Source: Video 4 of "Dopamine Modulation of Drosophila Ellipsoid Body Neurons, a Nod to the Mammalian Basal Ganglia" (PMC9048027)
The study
The authors image calcium-dependent bioluminescence in chosen central-complex neurons in the exposed brain of living, tethered adult female flies, and test whether dopamine affects responses to bath-applied drugs.

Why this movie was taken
It is a representative brain recording from the R2 ring neurons, which express GFP-aequorin (R20D01-GAL4 > 20xUAS-G5A). The label "R2: DA-NIC" means dopamine (100 µM final) then nicotine (100 µM final); in the protocol dopamine is applied 10 min before nicotine. GFP-aequorin emits photons when calcium is high, without excitation light. The single panel is a colour map of this signal, from dark blue (0) through purple and orange to yellow (above 0.25; units not printed). The paper's regions of interest are the ellipsoid body, left and right bulbs, and left and right cell bodies, but none is labelled in the frames. No clock or scale bar is visible; the frame interval, playback speed, objective and part of the protocol shown are not stated.

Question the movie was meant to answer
How does light emission from these neurons behave over time and space in this dopamine-then-nicotine recording?

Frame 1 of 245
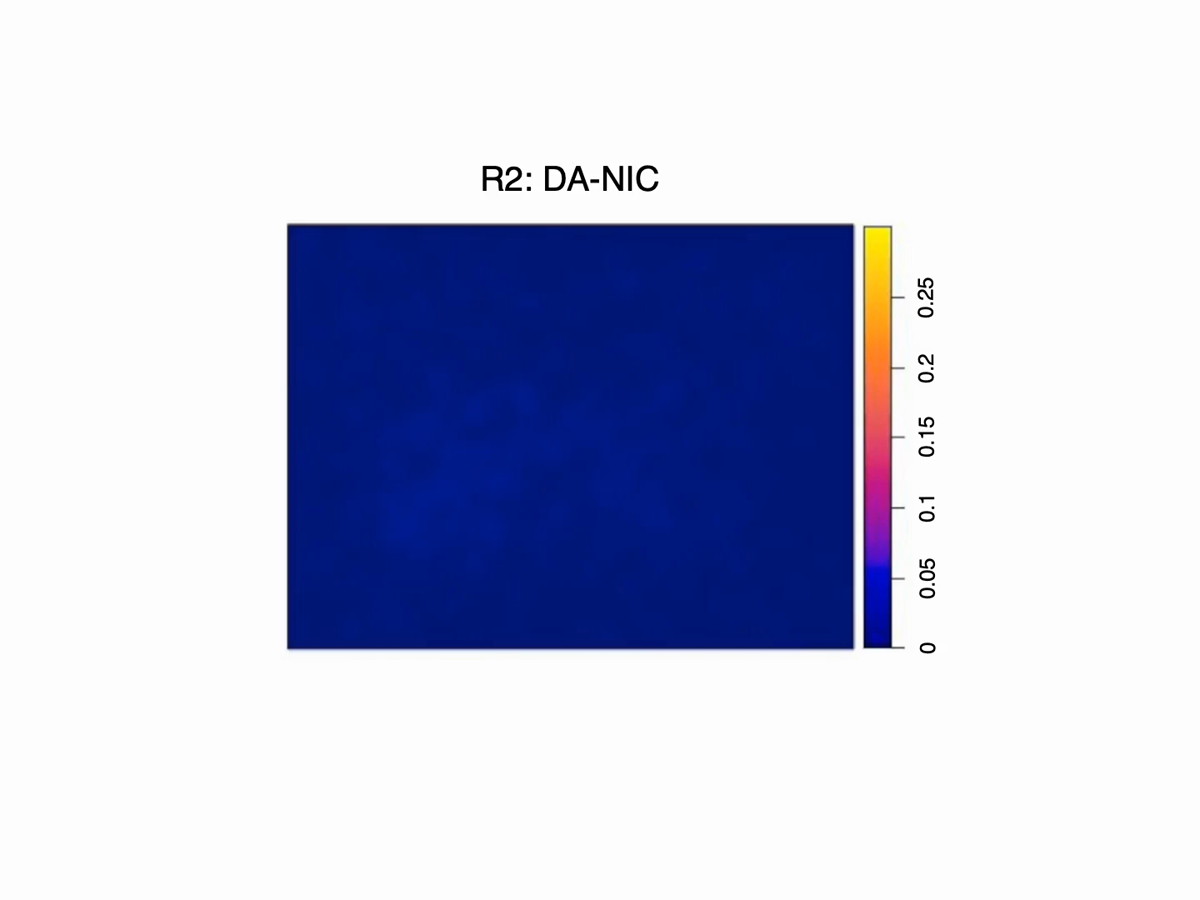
R2 ring neurons link the bulbs to the ellipsoid body on each side of the fly's central complex. From a lateral cluster of cell bodies, each neuron sends dendrites into the bulb and an axon into the ring-shaped ellipsoid body. Work elsewhere shows that ring neurons are largely GABAergic, that their bulb inputs carry visual information, and that dopaminergic neurons also innervate the ellipsoid body. Nicotine activates nicotinic acetylcholine receptors, so it can depolarize R2 neurons directly or through cholinergic circuits that drive them, and calcium then enters through the receptors and voltage-gated channels. Dopamine, acting through G-protein-coupled receptors, could change how strongly they respond; that is what the experiment tests. Calcium binding makes aequorin oxidize its bound coelenterazine, and the energy passes to GFP, which emits the photon. Because this response is steep, resting calcium yields little light, and each reaction uses up charged reporter.

Here the R2 neurons are quiet: emission sits near zero, with only faint, diffuse patches across the middle of the field and no recognizable ring, bulbs or cell bodies. The patches may be weak resting emission or photon noise. The frame cannot show whether dopamine is already in the bath, so this is the movie's starting state, not necessarily a drug-free baseline.

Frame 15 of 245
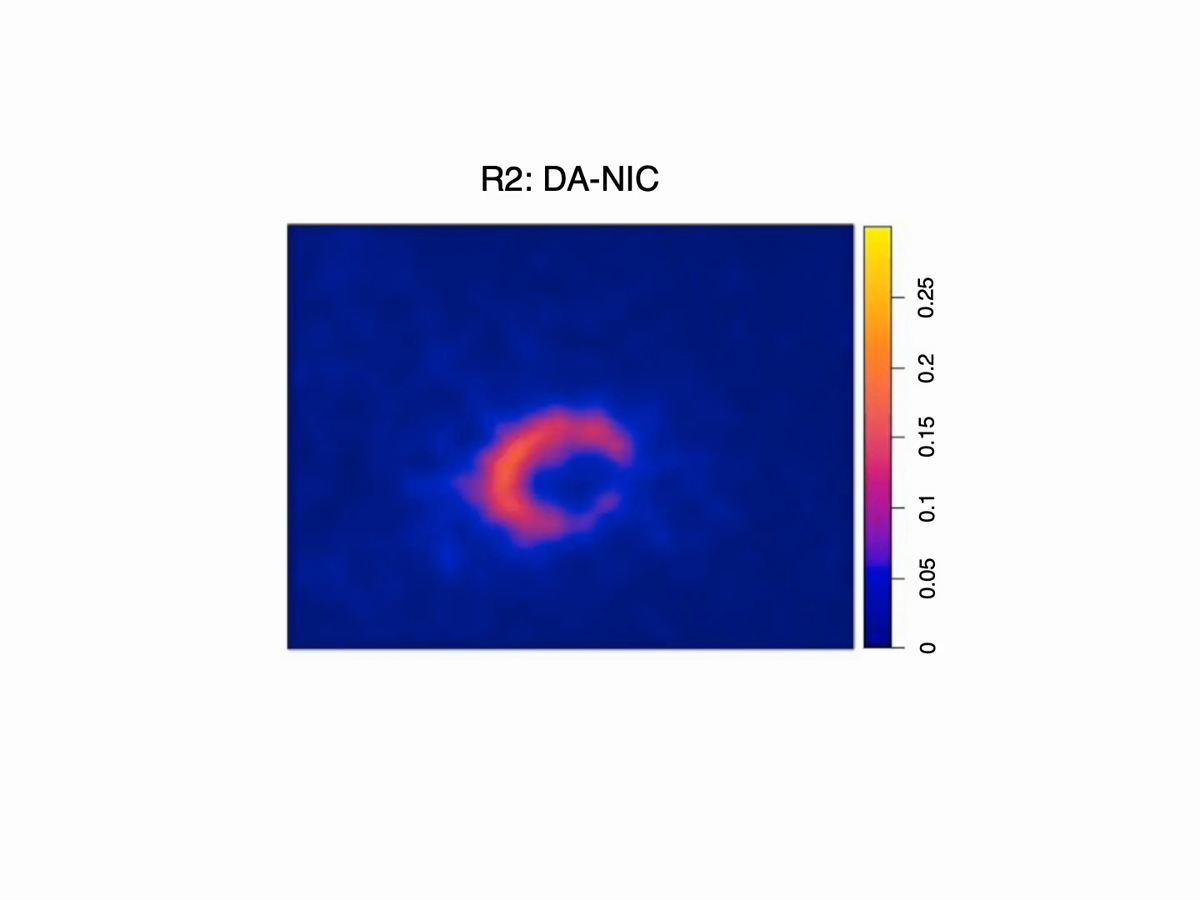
R2 neurons have switched from rest to a strong calcium rise in their axons, and the emission now outlines the ellipsoid body. Light appears first as a faint ring with a small hot spot on one flank and a fainter one opposite, then spreads through most of the ring and reaches about 0.15–0.2 along the first-active flank. Nicotine is the likely trigger, although no drug addition is marked: depolarization would open voltage-gated calcium channels in the densely packed axon terminals, and probably promote GABA release there.

The opposite flank stays weaker, leaving a C shape. In other work, single ring-neuron axons arborize around the whole ring, so this probably does not mean that a separate group of cells is silent. Local differences in calcium entry or drug arrival could explain it, as could tilt of the ring out of focus. Bulbs and cell bodies show no distinct signal; faint lateral patches stay below about 0.05.

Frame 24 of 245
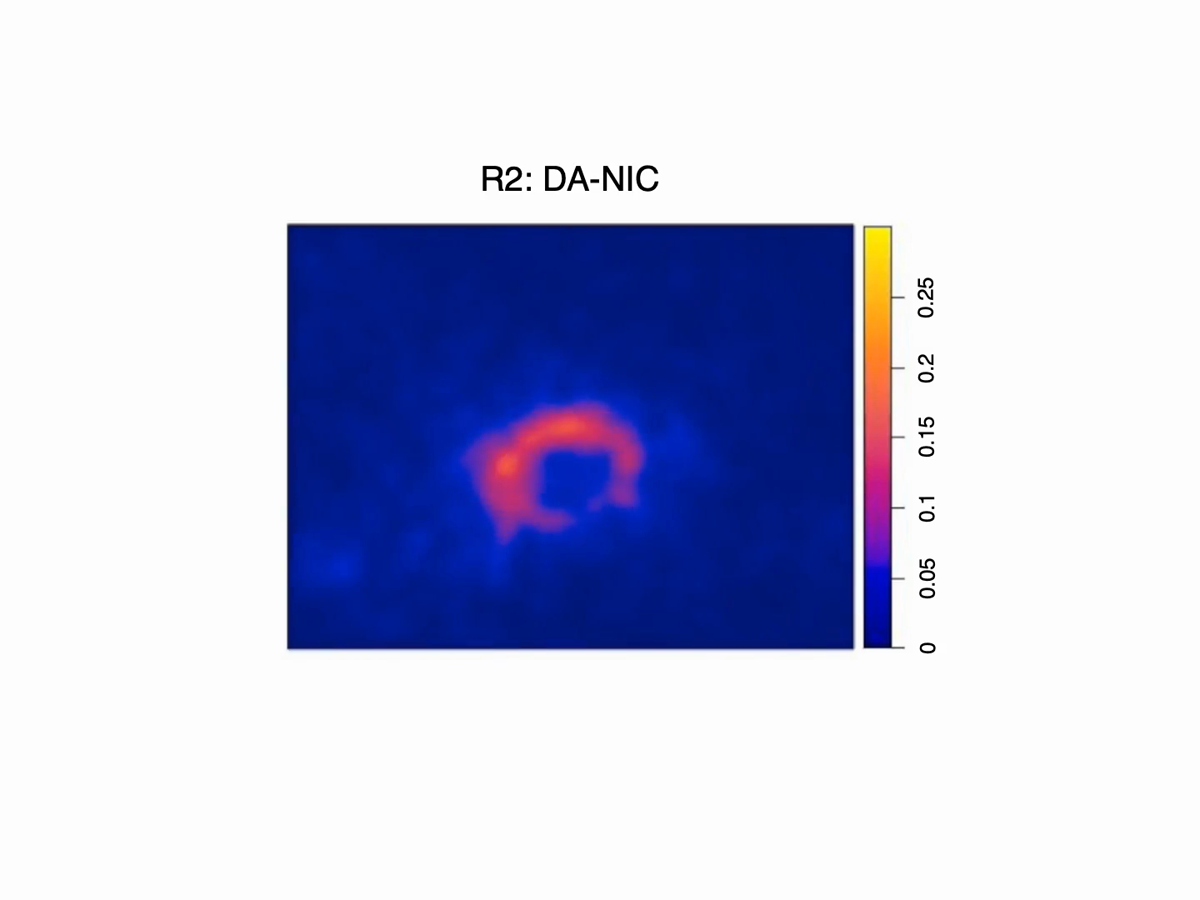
R2 axons keep their calcium high, and the response now fills more of the ellipsoid body. Peak emission holds at about 0.15–0.2, but the strongest signal has moved from a broad band along the first-active flank to the arc joining the two flanks, leaving one hot spot behind. The opposite flank, dark before, now reaches roughly 0.1–0.15, so only a small gap remains near its far end. This weakens a fixed focus problem as the cause of the C shape and fits axons there responding later or more weakly. The ring itself hardly moves, so tissue movement is an unlikely cause.

Because each aequorin reaction spends charged reporter, light this steady probably needs continuing calcium entry. The partial dimming of the first-active flank may mean falling calcium or local reporter depletion. The redistribution arrives in one step between held images, so it could also reflect photon sampling rather than a travelling wave. Outside the ring, one far-lateral patch on the side of the first-active flank stands out at just under 0.05, the first hint that R2 cell bodies there may be joining in.

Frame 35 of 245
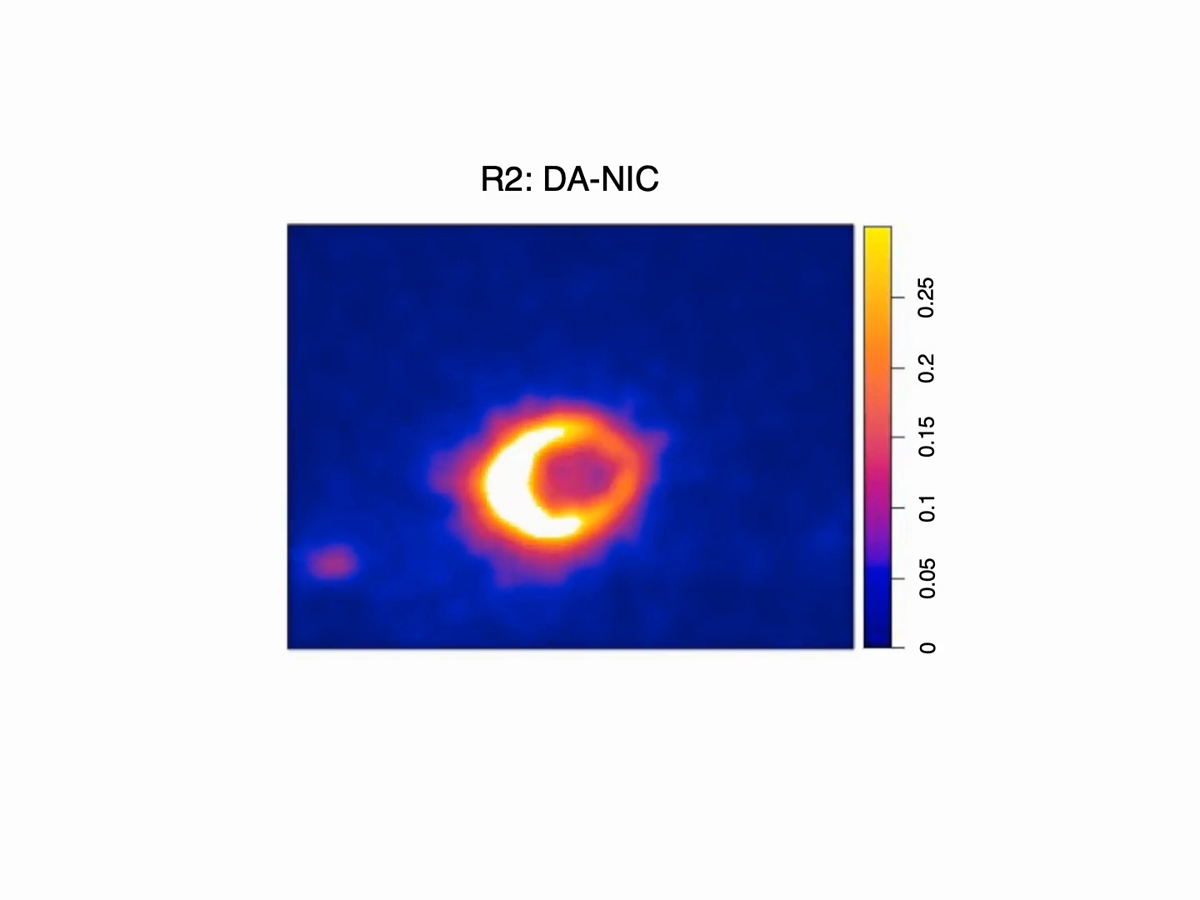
R2 axons now mount a much larger calcium response that closes the ellipsoid body ring. Emission first exceeds the colour scale along the arc joining the flanks, reaching into the opposite flank, then spreads over the arc and back along the first-active flank, when the ring as a whole is brightest. By the last image the arc and opposite flank are already dimming, the latter to roughly 0.2, while the first-active flank stays off scale as a C. The dominant site therefore shifts around the ring, probably through uneven calcium entry and clearance along its axons; the ring barely moves, so tissue movement explains little.

The opposite flank's strong turn argues against the lasting weakness suggested earlier, and the first flank's recovery argues against reporter depletion there. Nicotine-driven depolarization reinforced by voltage-gated calcium channels probably explains the surge. A companion recording of R2 neurons given nicotine alone also shows a full-ring surge with a moving dominant arc, so dopamine is not needed for this pattern, although its effect on size cannot be judged from one fly each.

A separate lateral spot reaches about 0.1 alongside the surge, probably R2 cell bodies or a bulb joining the response, with a barely detectable partner of 0.02–0.03 on the opposite side. Light in the ring's centre and surrounding halo is probably scattered or out-of-focus emission.

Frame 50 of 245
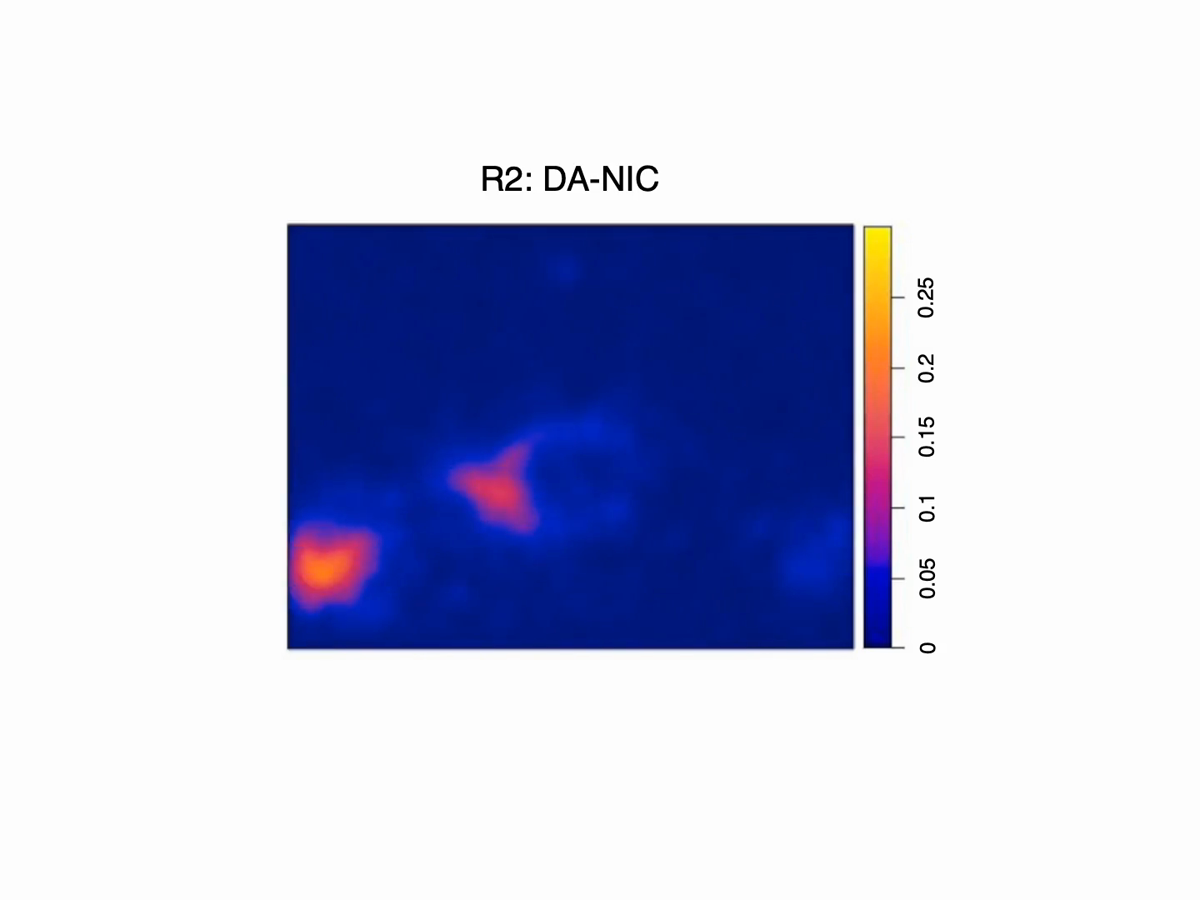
R2 neurons are now losing the calcium signal in their axons while a lateral compartment gains it. The ellipsoid body falls from off-scale to near background, the opposite flank first. The first-active flank fades last, leaving a wedge at about 0.15 whose tip points outward, possibly where axons enter the ring or toward the bulb. Receptor desensitization, channel inactivation and calcium pumping could end the axonal rise, but the surge may also have spent much of the charged aequorin there, so darkness need not mean resting calcium. A similar wedge is left beside the last-fading flank in R2 neurons given nicotine alone, so it does not depend on dopamine.

Meanwhile the lateral spot grows and climbs to roughly 0.2, with its faint counterpart on the other side rising to about 0.04. This paired, far-lateral layout makes cell bodies more likely than bulbs. Why they lag the axons is a guess: slower entry, release from internal stores or later drug access. Late rising is not a fixed property of somata, because in the nicotine-only recording one cluster brightens with the first arc and fades before the ring peaks. The stronger cluster lies beside the longer-lasting flank, suggesting a shared bias: stronger activation or drug access on that side, or tilted focus.

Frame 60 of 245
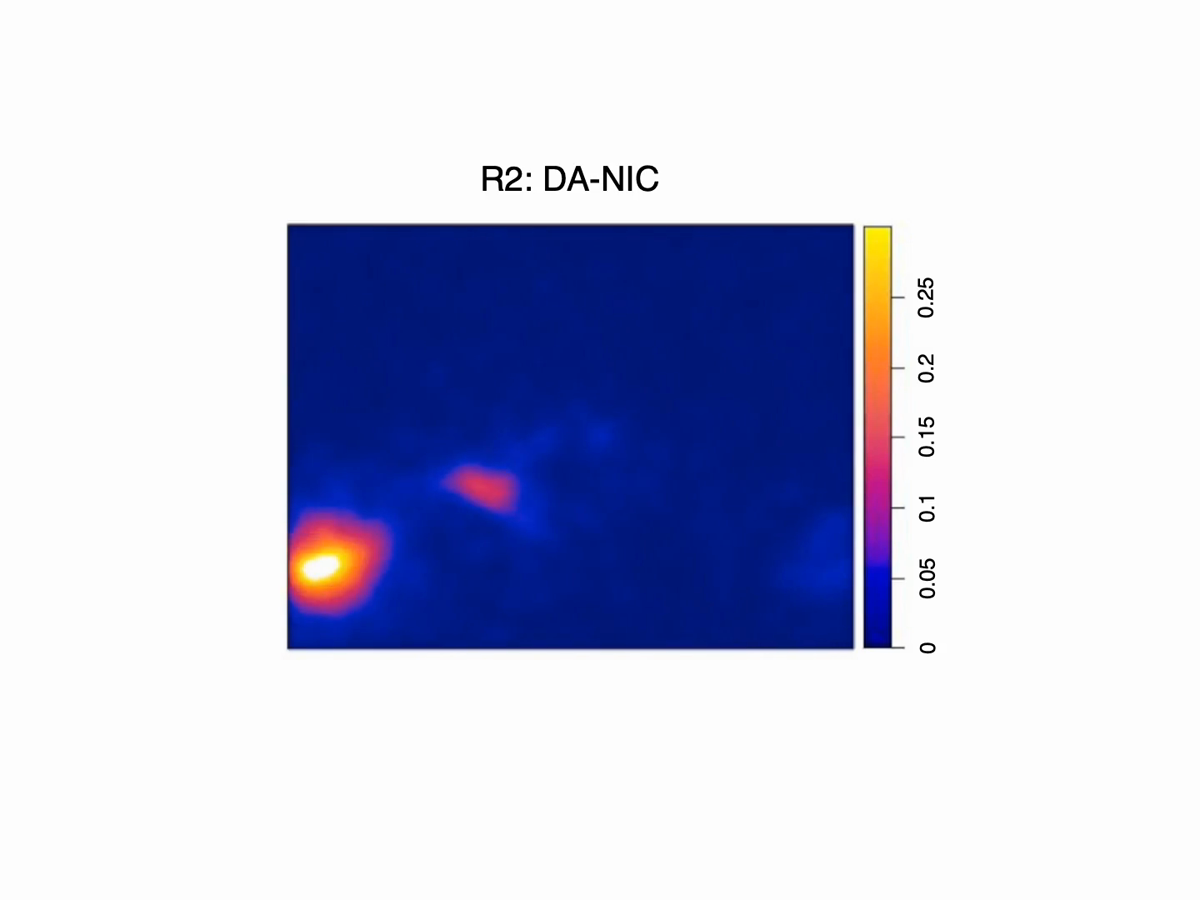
R2 neurons now concentrate their calcium signal in the presumed cell-body cluster, which climbs from roughly 0.2 to beyond the colour scale and widens, although scattered light may add to the spread. The ellipsoid body axons fall to near background, so the compartments are running on separate time courses. Nicotine probably still acts on the somata: isolated insect neuron cell bodies carry functional nicotinic receptors [PMC3263464], and calcium entry there, perhaps with store release, would outpace clearance. The somata also hold their own charged aequorin, so spent axonal reporter would not limit their light.

The wedge loses its ring-side prongs but keeps a compact core near 0.1–0.15, at the outer edge of the ring's flank and drawn out toward the cluster. R2 neurons branch in the bulb and then enter the ring through the lateral ellipsoid fascicle [PMC6278638], so this core is probably bulb dendrites, perhaps mixed with the incoming axon bundle. The opposite cluster stays below 0.05, so the strong side bias persists, whether from unequal activation, drug access or focus.

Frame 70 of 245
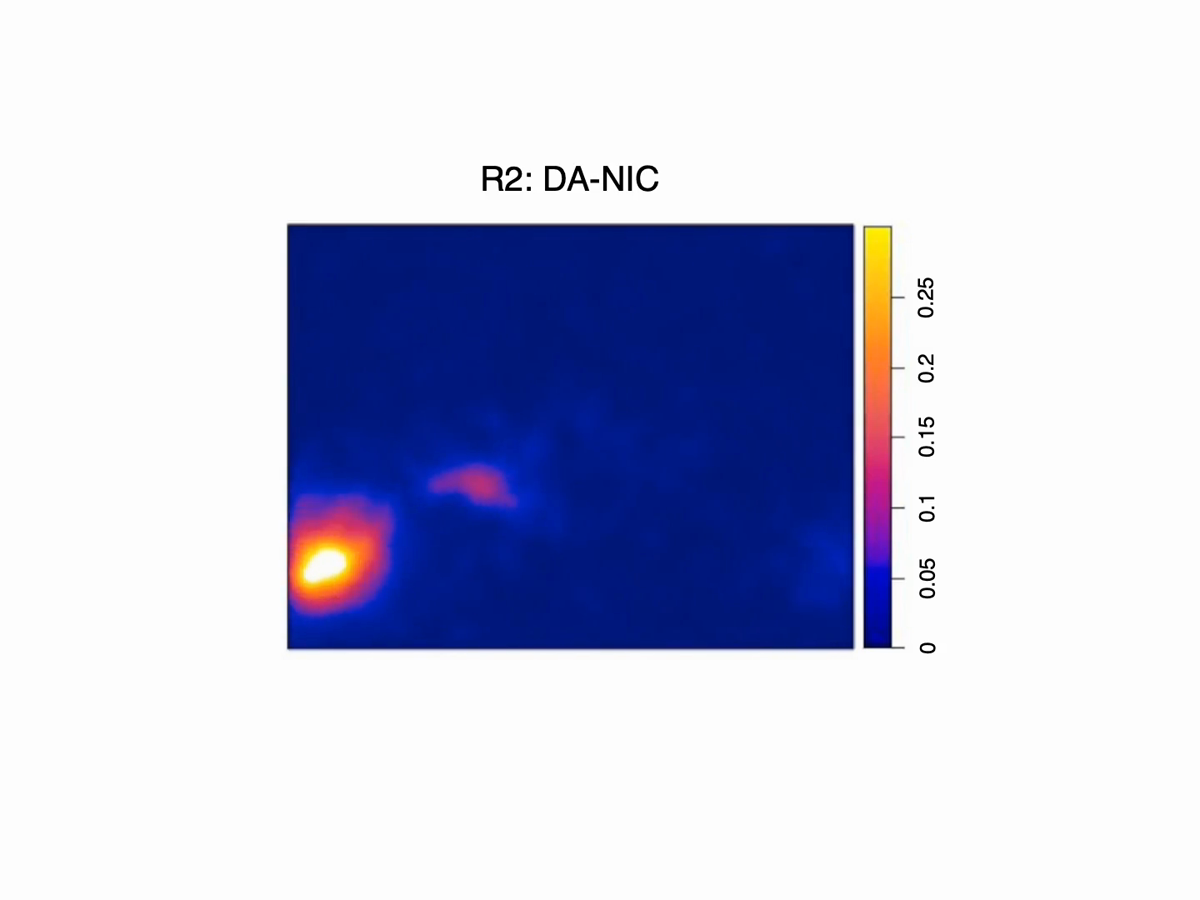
R2 neurons hold calcium high in the presumed cell-body cluster while the presumed bulb slowly loses its signal. The cluster's core stays beyond the colour scale and widens slightly, and the region above about 0.1 extends along one edge, probably as neighbouring somata join in, although scattered light could contribute. Because spent aequorin recharges slowly, such sustained light implies that calcium is still elevated and reporter remains. Continued entry or store release, with slow clearance from the large somatic volume, would explain it.

The bulb dims from roughly 0.13 to 0.1 and narrows into a streak pointing toward the cluster. Its persistence as the last traces of the ring fade strengthens the bulb reading. The streak may include the neurites joining somata to bulb, but the gap to the cluster stays below 0.05, so no calcium spread between them can be claimed. Falling calcium or spent reporter could both dim the bulb. The opposite cluster remains barely detectable.

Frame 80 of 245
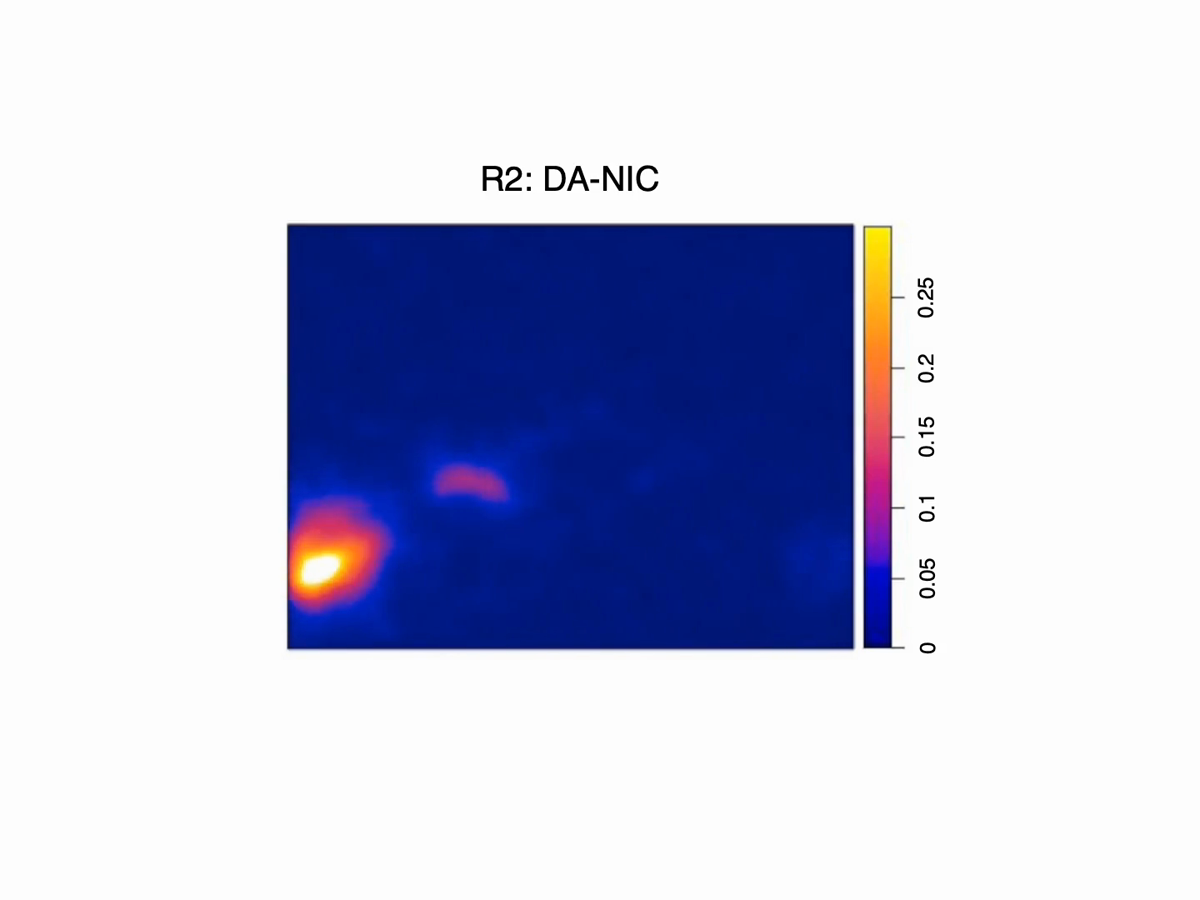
R2 neurons stay in the late, somatic phase of the response, with calcium in the presumed cell-body cluster at a plateau rather than still building. The cluster's core remains beyond the colour scale, while its moderately bright surround stops widening and contracts slightly. Calcium entry or store release probably now roughly balances clearance, with the less active somata beginning to fall. Gradual loss of charged aequorin would look similar, and saturation hides any change in the core itself.

The presumed bulb fades only slightly, to about 0.1, and persists as a compact arc. This slow decline, unlike the ring's rapid loss of signal, suggests that its dendrites keep a modest calcium entry, perhaps from continuing cholinergic drive, and still hold charged reporter. Its taper toward the cluster does not last, which weakens my earlier suggestion that the streak includes neurites. The ellipsoid body axons show no renewed response, and the opposite cluster remains below 0.05.

